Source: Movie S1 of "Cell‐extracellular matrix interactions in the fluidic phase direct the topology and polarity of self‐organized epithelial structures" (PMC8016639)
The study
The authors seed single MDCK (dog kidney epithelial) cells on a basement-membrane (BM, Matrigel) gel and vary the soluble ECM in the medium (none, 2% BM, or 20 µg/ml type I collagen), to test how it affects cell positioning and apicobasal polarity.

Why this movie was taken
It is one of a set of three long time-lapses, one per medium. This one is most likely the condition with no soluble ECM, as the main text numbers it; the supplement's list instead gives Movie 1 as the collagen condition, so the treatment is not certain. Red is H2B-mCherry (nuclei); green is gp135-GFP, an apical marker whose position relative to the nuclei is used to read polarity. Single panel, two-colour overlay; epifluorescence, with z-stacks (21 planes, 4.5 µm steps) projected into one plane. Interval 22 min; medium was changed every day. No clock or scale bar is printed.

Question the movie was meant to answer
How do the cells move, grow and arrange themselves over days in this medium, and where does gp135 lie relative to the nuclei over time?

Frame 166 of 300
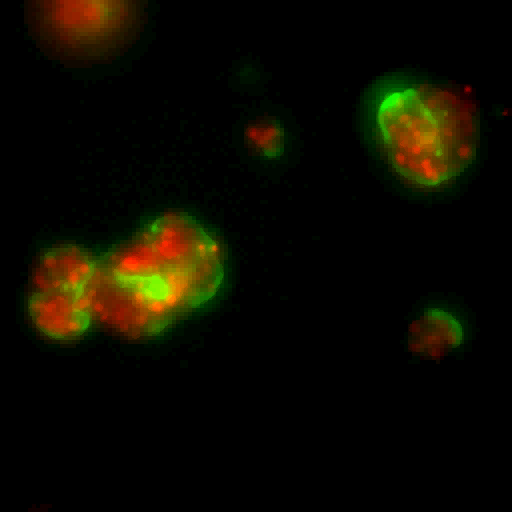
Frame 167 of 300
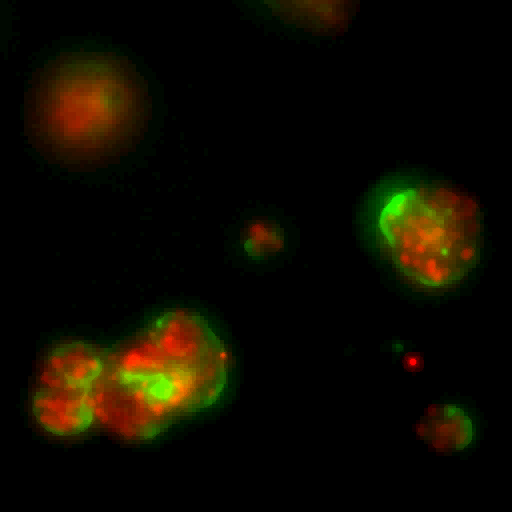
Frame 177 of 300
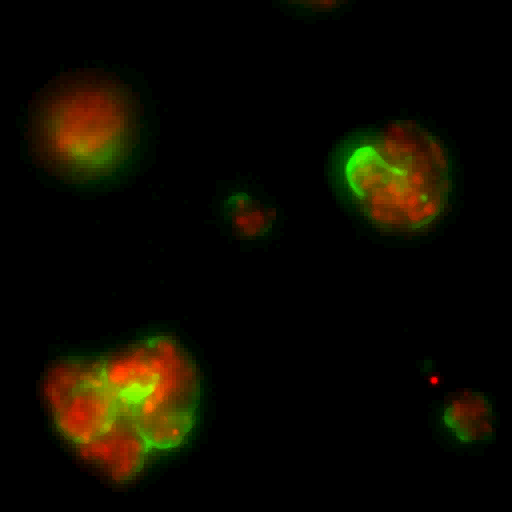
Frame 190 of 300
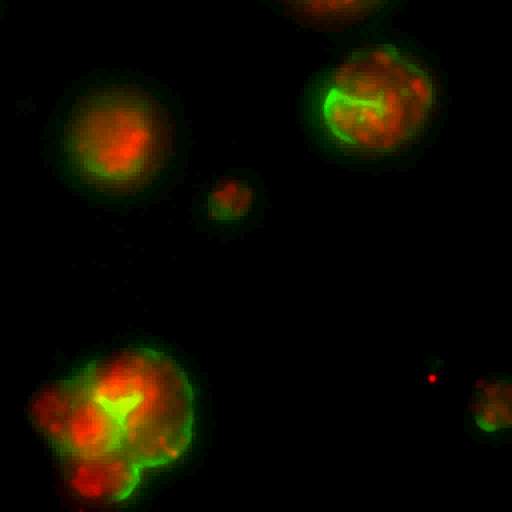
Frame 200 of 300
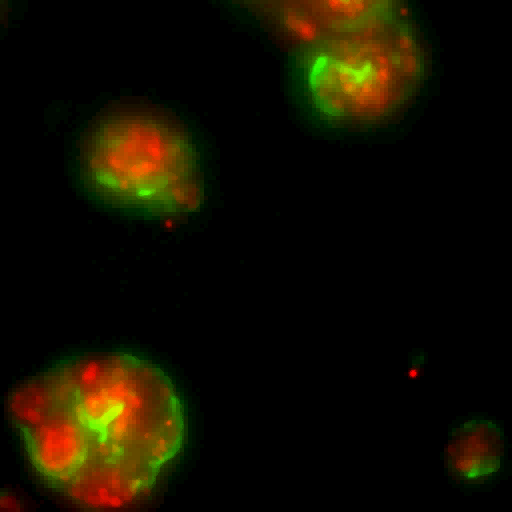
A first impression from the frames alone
An outer gp135 cap folds inward as a hook before this aggregate meets its next neighbour. Seen: a thick outer cap at 167 becomes a curved hook at 177-180 and a sharp line running into the nuclei at 188-190, all before the contact at about 197. By 200 the inner part is branched, and from 206 a central focus is seen out of focus. Inference: invagination followed by pinch-off would be a second route to internal apical surface, different from trapping between two fusing bodies. The furrow could still be a delayed result of the earlier absorption of a small group (134-146). The defocus from 206 hides whether the link was cut.

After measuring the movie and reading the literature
Outer apical patch gains an inward-running arm
In one merging clump of kidney cells grown without dissolved matrix, the bright outer patch of apical (top-surface) marker gains an arm running into the clump before its next merger, along a line where an inner marker band had already shown hours earlier, so a fresh infolding is not demonstrated.

What could not be tested comes first: there is no depth information and no tracer, so a fold, a seam and a sheet turning edge-on cannot be separated outright, and sealing into a lumen is unknown. The finding is one aggregate of three followed in one movie.

Kidney epithelial clusters that begin with the apical marker gp135 outside must bring it inside to make a lumen. The reader saw an outer cap become a hook, then a line into the nuclei, and suggested folding as a route separate from trapping between merging clusters.

The hook is real. With the aggregate registered, the arm rises from about 0.4 of cap brightness at 150-156 to above 0.9 at 179-185 and narrows from 18 to about 7 pixels, before contact with the next neighbour at about 193-194. Inward advance of the tip appears in one kymograph but not in a second trace. The arm is already visible at 163-166; a stage jump at 167 lowers its contrast and exaggerates the later change.

The aggregate was assembled from several groups between 94 and 146. I carried the arm's path back in time. A green line sat on it at 141-146, the strongest of 12 orientations, faded at 149-161 and returned from 164. That favours a seam left by recent mergers over a newly made fold. But at 127-139 the path is not special, and the difference in nuclear brightness across it is distinctive only around 152-161, so tracing it to the first fusions failed. Fading and return would also fit a tilting sheet. That the line is a lobe boundary, and that one lobe closes over the other, are inferences. In the same movie the other two aggregates gain internal gp135 after merging, which makes merger-derived surface plausible.

I put the seam at about 60%, active folding at 20%, projection at 15% and joining of internal puncta at 5%.

Fig 2A matches this movie, fixing the treatment as no soluble ECM, where the paper reports merging without general polarity. It does not mention the hook. It does say that with soluble basement membrane gp135 turned over into a cluster from one local side, the nearest known result, without a route. MDCK sheet folding under collagen (PMC4149355) and apoptotic reversion of apical-out spheroids (PMC13405224) are published. None of three other movies showed a hook at sampled frames, and none is the same condition. What remains new is a single detailed example.

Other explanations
(1) Active invagination of the outer cap, about 20%. For: the arm is continuous with the cap, no new contact, kymograph tip moves inward. Against: a line was on the path before; tip advance not reproduced by the second trace; no constriction marker; n = 1.

(2) Roll or projection of a sheet turning edge-on, about 15%. For: maximum projection; the arm narrows 18 to 7 px while mean green is flat; the line fades and returns on one path, as a tilting sheet would; the opposite rim comes into view at 175-187; the 167 jump changes arm contrast. Against: red sharpness does not rise with the arm, internal puncta keep their places, the arm persists through about 55 degrees of in-plane rotation. It can act together with the leading explanation.

(3) Internal gp135 puncta joining the cap, about 5%. For: an elongated punctum near the cap top and a central focus precede the arm. Against: a line, not only puncta, at 141-146.

(4) Splice, drift or saturation creating the arm: rejected; it is on both sides of the splice and grows smoothly from 170 to 181.

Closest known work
Nearest: PMC8016639 (source, opened). Same: gp135 goes inside from one local side of an MDCK cluster. Different: reported for soluble BM, at 3-4 h intervals and with no route given; this case is without soluble ECM, at 22 min, with a continuous arm visible.

PMC4149355 (passages opened): an MDCK sheet overlaid with collagen folds from its periphery and forms a lumen, gp135 facing inside. Same: outer apical surface becomes internal by folding. Different: flat colony and gel overlay, not a free aggregate.

PMC13405224 (passages opened): apical-out MDCK spheroids revert to apical-in by apoptotic cavitation. Different route.

PMC11609601 (abstract only): apical protein is endocytosed from the periphery at two cells. PMC8097322, PMC7387529 (abstracts only): organoid and spheroid fusion.

Left as new: one detailed time course of an arm continuous with an outer gp135 patch, without soluble ECM.

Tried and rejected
Fixed-threshold tracing missed the arm before 178. Ridge tracing with automatic tip depth jumped between 0.66 and 1.0 by linking to puncta. Bright-pixel depth was affected by halo and by the neighbour after 193. Outline notch depth fluctuated (4-17 px) and changed at the splice, so it is no longer used as evidence. The earlier claim that the boundary traces to the 94-127 fusions was tested and failed before 141. Fixed-path test in a check loses the hook at 179-185 because the arm bends off the path; it detects it at 173-176, which is its positive control. Only 167 and 234 are large frame jumps.

